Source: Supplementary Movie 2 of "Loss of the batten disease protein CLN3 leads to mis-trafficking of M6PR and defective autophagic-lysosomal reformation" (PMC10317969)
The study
The authors remove or overexpress CLN3, a lysosomal membrane protein, in cultured human ARPE19 cells and examine protein trafficking and how lysosomes behave and are renewed, including during long starvation.

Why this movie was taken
It is the wild-type condition, paired with a separate movie of CLN3-knockout cells. Live cells were starved of serum and glutamine for 16 h. According to the methods, lysosomes are labelled by fluorescent dextran (dextran-488, taken up for 1 h the day before, then washed out) and nuclei by Hoechst. Dextran appears to be the white signal and nuclei the blue one; the frames carry no labels. Single panel, described as confocal super-resolution microscopy. The methods give 3 s between frames for live movies in general; the file has 50 frames and is said to play at 5 frames per second. No clock or scale bar is visible in the frames supplied.

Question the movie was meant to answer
What do the dextran-labelled lysosomes look like, and how do they behave over time, in wild-type cells after prolonged starvation?

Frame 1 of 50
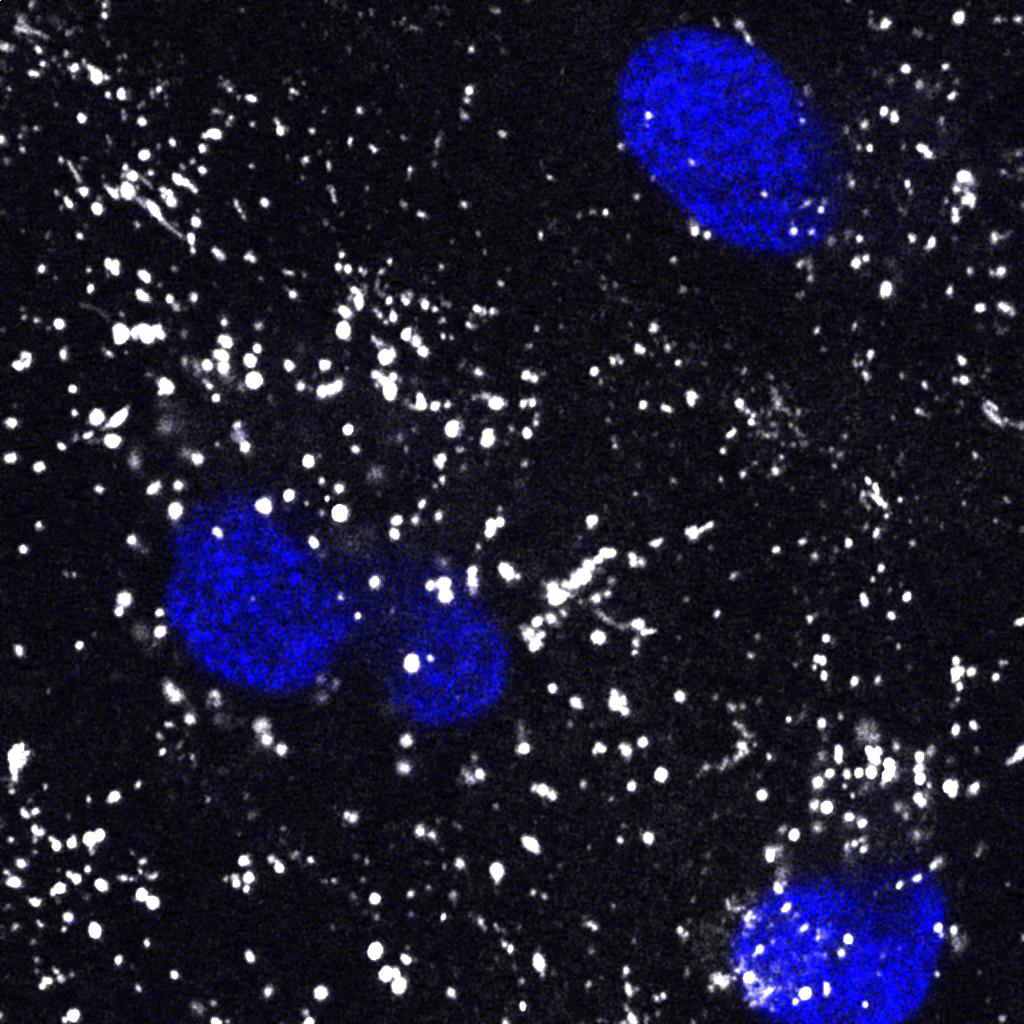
These are human retinal pigment epithelial cells whose lysosomes carry endocytosed dextran, a sugar polymer they cannot readily digest. After the overnight chase it marks the lumen of lysosomes and of the autolysosomes formed when they fuse with autophagosomes. Starvation shuts down mTORC1 and drives autophagy, which consumes lysosomes. In other cell types, nutrients released by digestion later reactivate mTORC1, and autolysosomes extend membrane tubules along microtubules that are cut into new lysosomes (autophagic lysosome reformation). The movie tests whether wild-type cells remodel their lysosomes this way at 16 h, as the reference for cells lacking CLN3.

At this point the cells hold a large, mixed lysosome population. Most are separate round bodies, some gathered beside the nuclei and many spread into the peripheral cytoplasm; those overlying nuclei probably lie above or below them. A minority are elongated: thin threads in one peripheral region, a curved strand joining brighter bodies, and a thick, lumpy rod near the paired nuclei. The threads are good candidates for reformation tubules, but the rod could be lysosomes lined up on a microtubule, and a fast-moving vesicle can smear into a line. Because dextran reports lumen rather than membrane, cargo-poor tubules may be missed. One frame cannot show whether any tubule is growing, retracting or dividing.

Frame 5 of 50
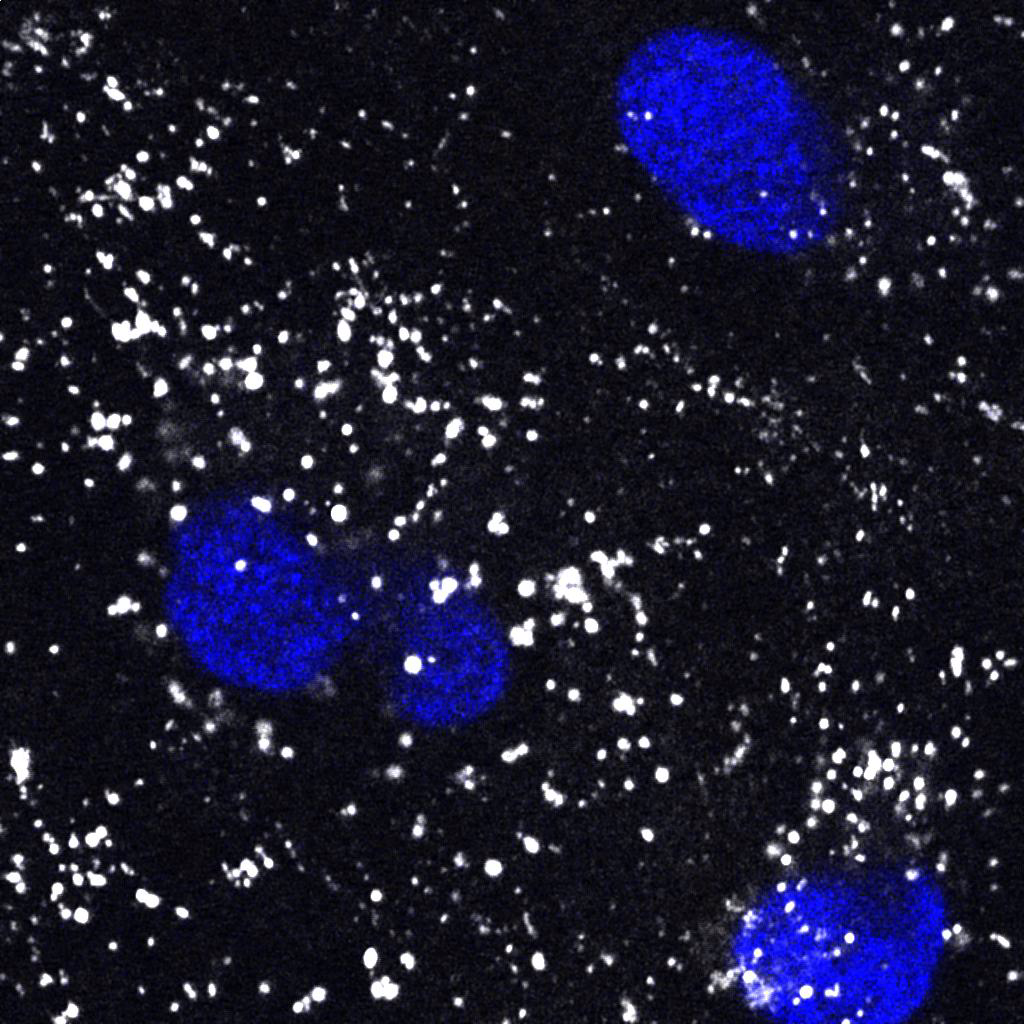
A wild-type lysosome near the lower nucleus gives a candidate for tubule scission within four frame intervals, about 12 s if the general 3 s setting applies. Its bent, beaded thread smooths and lengthens in frame 2 and its tip bends aside in frame 3. In frame 4 only a stub remains, and a dim rod lies apart from it where the bent tip had been; the rod is still there in frame 5. That fits a tubule pulled out by motors and then cut; in other cultured cells a tubule budded off about 30 s after it formed (PMC4585463). The neck is not seen breaking, so retraction beside a second thread coming into focus could look the same.

Beside the paired nuclei, the lumpy rod separates into clumps that gather into a cluster, so it was probably several lysosomes lined up on a microtubule. The curved strand next to it contracts, re-forms as a thin thread and ends as a beaded chain. In the periphery, the longest thread shortens, but another extends from the same bright body by frame 5, so tubules there turn over. Many rounder lysosomes barely move, so the remodelling is local.

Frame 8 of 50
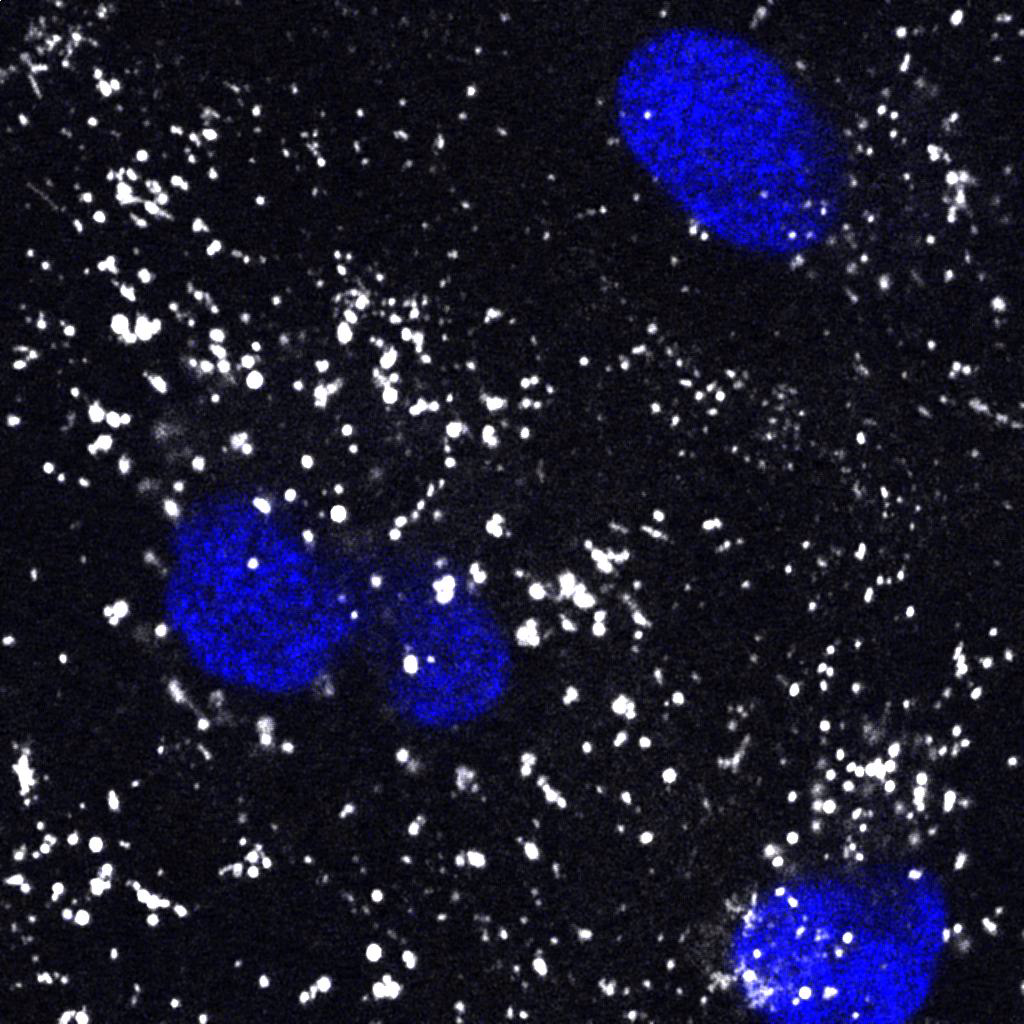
Wild-type lysosomes keep switching between beaded and continuous forms, so tubulation here looks dynamic and partly reversible. Next to the paired nuclei, the beaded chain gives way in one frame to a straight, dim thread running from beside the cluster to a brighter body, then to a shorter, thicker piece by frames 7 and 8. I therefore would not read that beading as completed scission: dextran may pool in swellings along a narrow tubule, although separate lysosomes regrouping on a microtubule could look similar.

Near the lower nucleus, the dim rod that parted from the stub stays separate through frame 8 and drifts about a tenth of the nucleus's length farther away. A free tubule would behave this way, which strengthens the scission reading, but the rod has not rounded into a new lysosome. The stub itself curls into a hook, then shows a slim arm in both later frames, so the remaining body is still flexible or re-extending. Closer to the paired nuclei, a faint bridge joins two bodies for only one frame, either a brief tubule or a small vesicle crossing. Most round lysosomes only jiggle, as if tethered or confined.

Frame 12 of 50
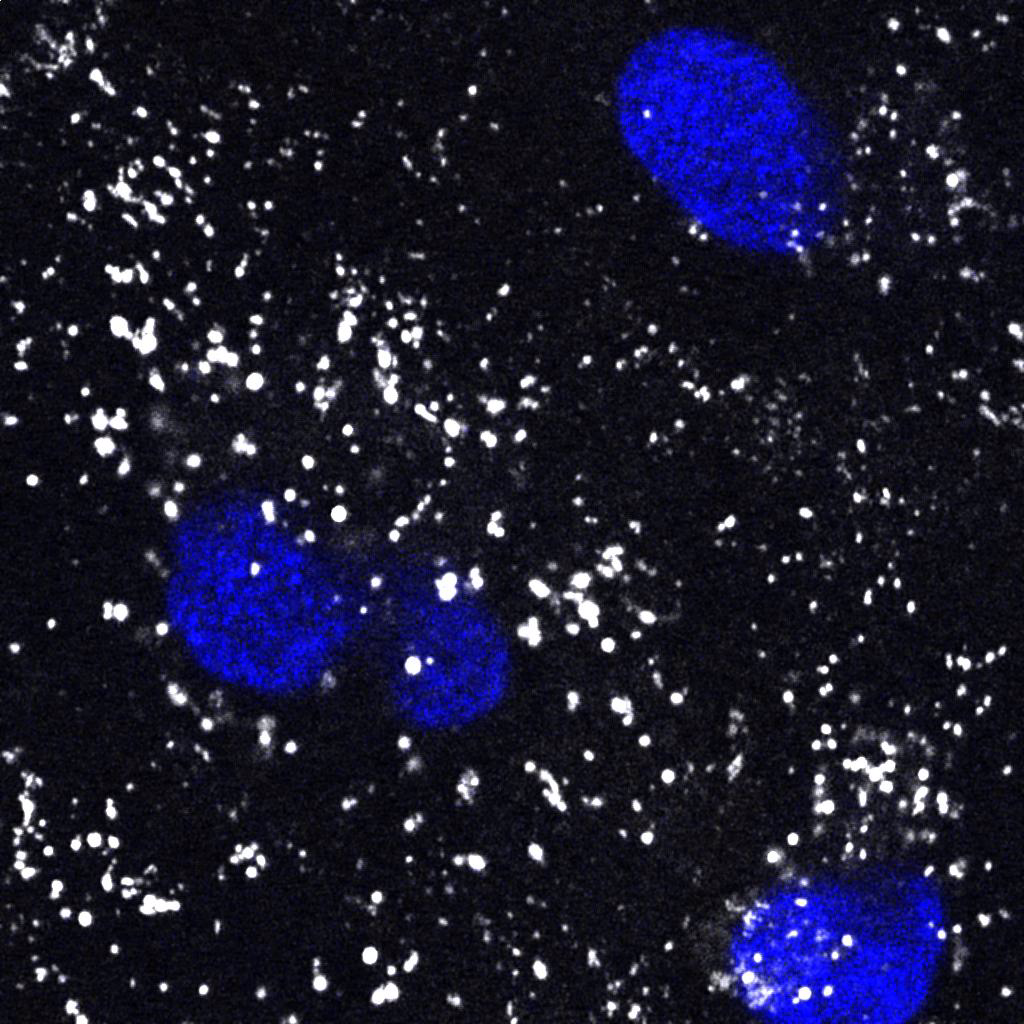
A lysosome beside the paired nuclei draws out another clear tubule. The thick piece next to the cluster opens into a straight thread ending at a brighter body. That link then shortens, and by frames 11 and 12 a dim, curved thread projects from the body's far side, into the peripheral cytoplasm. Its attachment and persistence over two frames favour a tubule drawn out by kinesin on a microtubule over a passing vesicle. The low dextran signal fits a narrow lumen holding little cargo.

Nearer the lower nucleus, the free rod vanishes from beside the stub in frame 9, just as a rod of similar length appears closer to the paired nuclei. That rod holds through frame 10, lies faintly near the stub again in frame 11 and is not visible in frame 12. If it is one object, the severed piece is being carried to and fro, probably by motors, but the jump in frame 9 makes identity uncertain. The hooked stub meanwhile spreads into a row of beads reaching toward a round neighbour, either a tubule dividing or small lysosomes sharing a track. The curved row of puncta above the paired nuclei broadly holds its arrangement, as lysosomes parked on a microtubule or swellings on one tubule would.

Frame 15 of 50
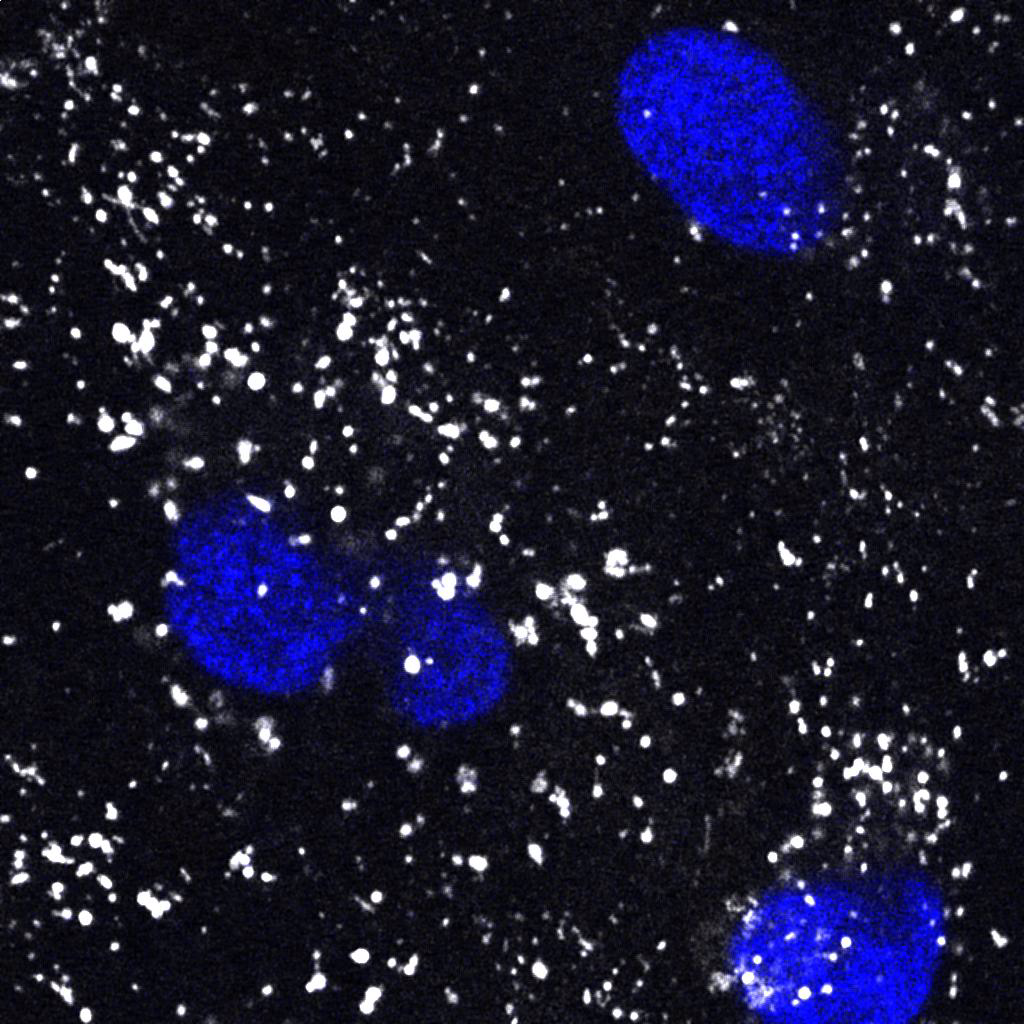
Tubule-like extensions in these wild-type lysosomes remain short-lived, and some can be seen growing. In the periphery above the paired nuclei, a bright, stationary lysosome extends a dim thread that is short in frame 14 and about twice as long in frame 15, while its base stays put, as expected of a tubule pulled along a microtubule. Between the paired and lower nuclei, a small lysosome also raises a fine upright thread in frames 14 and 15. By contrast, the curved thread beside the paired nuclei is gone by frame 13; its body then shows a tapered tail toward the cluster and a short outer spur in frame 14, which fits retraction, though scission or focus loss is possible.

The dim free rod is faintly visible again near the stub in frame 13, tilts upright and shifts toward the lower nucleus by frame 14, then slows. It keeps about the same length as before, so it is probably the same free tubule carried along a track. Nearby, two lysosomes draw closer and keep a faint bridge through frames 14 and 15, suggesting a shared tubule or tethering. Most round lysosomes still only jiggle, and no neck is seen breaking.

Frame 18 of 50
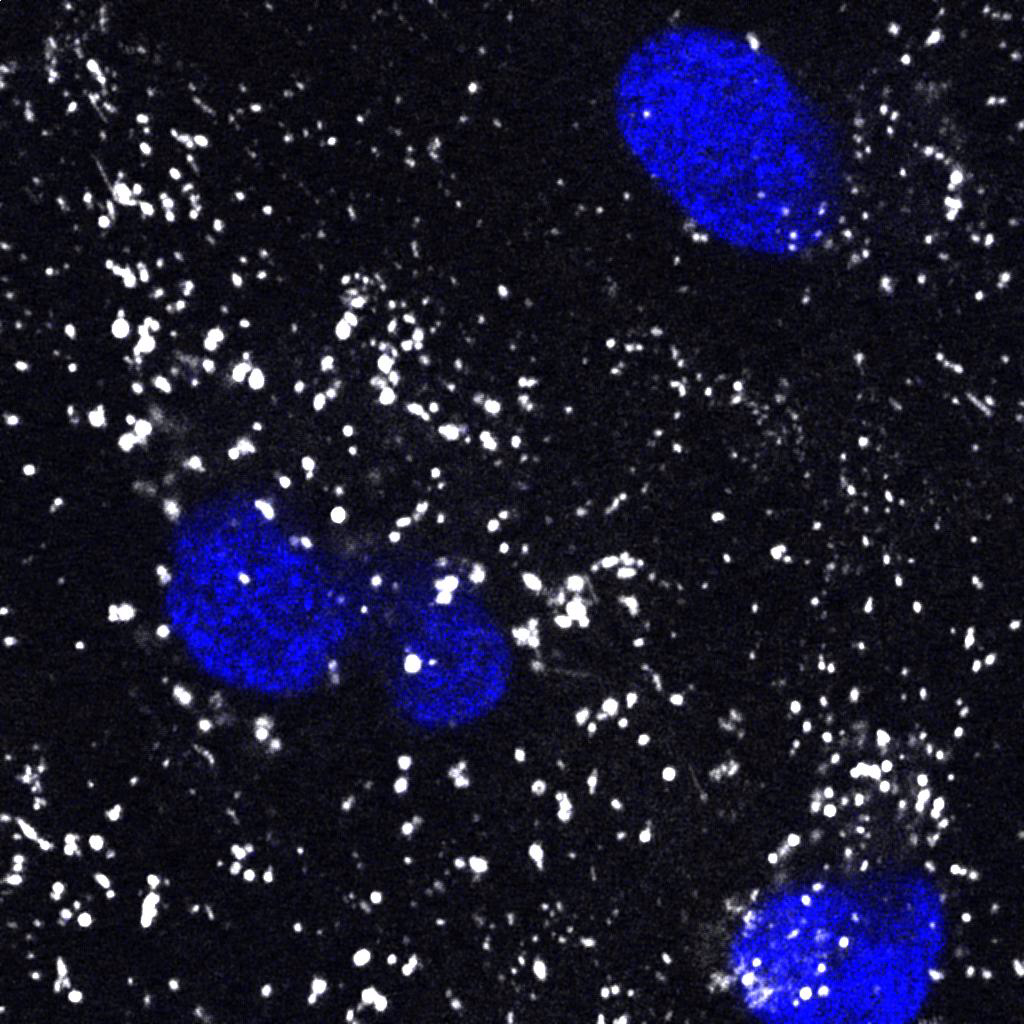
Motors now move a whole lysosome away from the cluster beside the paired nuclei while its neighbours pack together. The row hanging from the cluster draws into a compact clump by frame 16, but its lowermost member leaves, moving outward through frames 16 and 17 to the edge of the group below. Its round shape throughout marks it as an existing lysosome on a track, probably driven by kinesin, rather than a new one budding off. The tapered tail of the body just outside the clump sharpens in frame 16, then is lost as that body becomes compact and lobed by frame 18, which favours retraction.

A new tubule candidate appears in frame 18: a dim, straight thread leading from a small body just below the clump into the cytoplasm. It was absent one frame earlier, so it probably extended rapidly, though it could have moved into focus. The bright peripheral lysosome replaces its earlier downward thread with two short spurs in frame 17 and a long thread the other way in frame 18, so one organelle repeatedly tubulates. The free rod travels back toward the paired nuclei, about a fifth of a nucleus's length, so it reverses direction as bidirectional transport would. No neck is seen breaking.

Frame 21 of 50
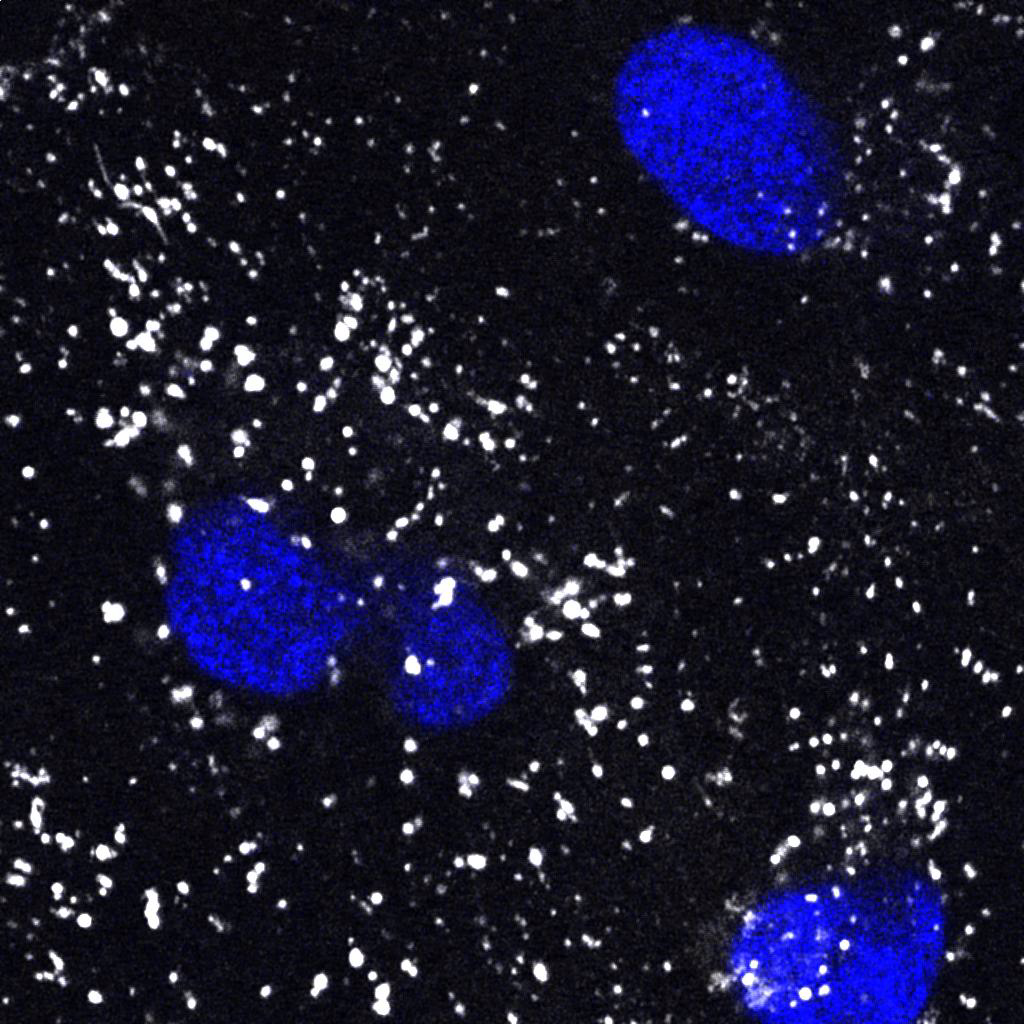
A lysosome next to the paired nuclei appears to move along the path of its own extension. The dim thread seen in frame 18 is replaced one frame later by a brighter body farther out on the same line, with a thin tail toward the nucleus and a thicker arm ahead. By frame 21 the body is compact, has turned upright and sits near a neighbouring group. If it is the same lysosome, motors probably pulled the tubule first and the body followed, so this extension ended in transport or reabsorption rather than a visible cut.

Other tubules last longer. The small lysosome below that group, which lacked a clear thread in frame 18, again raises one through frames 19 to 21. The bright peripheral lysosome keeps its long thread, curved by frame 21, and its neighbour draws out a tapered tail. Near the lower nucleus, the free rod bends into an L in frames 19 and 20, then looks straight again. Bending while holding its length fits a flexible membrane tubule, and its persistence rules out the smear of one fast vesicle. The arched chain gathers into lumps and the central clump loosens, favouring separate lysosomes over one beaded tubule.

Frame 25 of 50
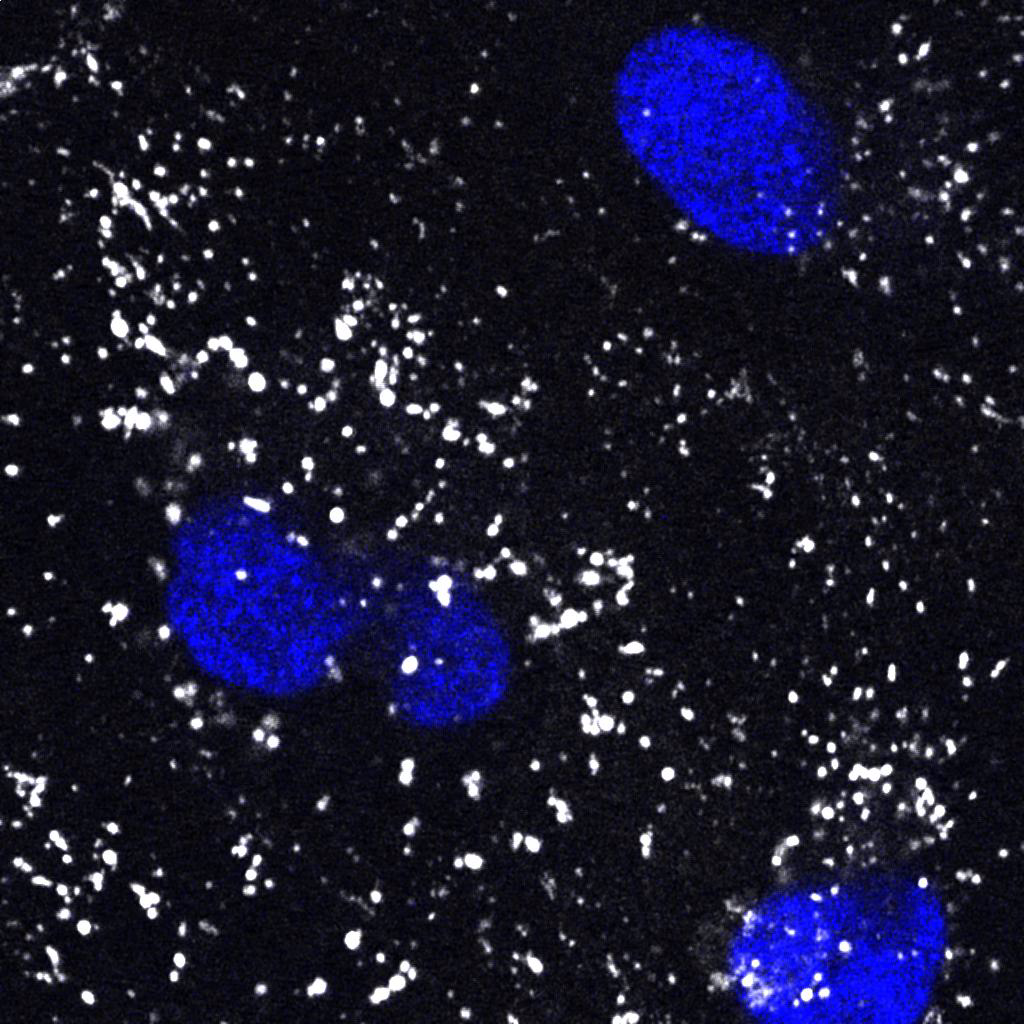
Directed transport now redistributes whole lysosomes and brings some into contact. The lysosome that followed its own extension reaches the group below: a thin bridge links them in frames 22 and 23, and by frames 24 and 25 it lies against the group. That looks like tethering or the start of a kiss-and-run exchange, but content mixing cannot be judged because both already hold dextran. Meanwhile a round body at the outer edge of the cluster beside the paired nuclei departs by frame 24, then nearly stops, lying elongated in the cytoplasm. It was already distinct in frame 21, so this is probably a kinesin-driven run of an existing lysosome. The rest of the cluster rearranges into a curved row and a straight row, as if aligned along tracks.

The fine upward thread on the small lysosome below lasts through frame 24 and is a stub by frame 25. Farther into the cytoplasm, dim lumpy bodies bear faint threads in frame 24 that are gone one frame later; retraction, scission or focus loss could explain both. In the periphery, the bright lysosome and its neighbour swap threads among several directions and by frame 25 carry roughly parallel tails, so tubules there keep renewing.

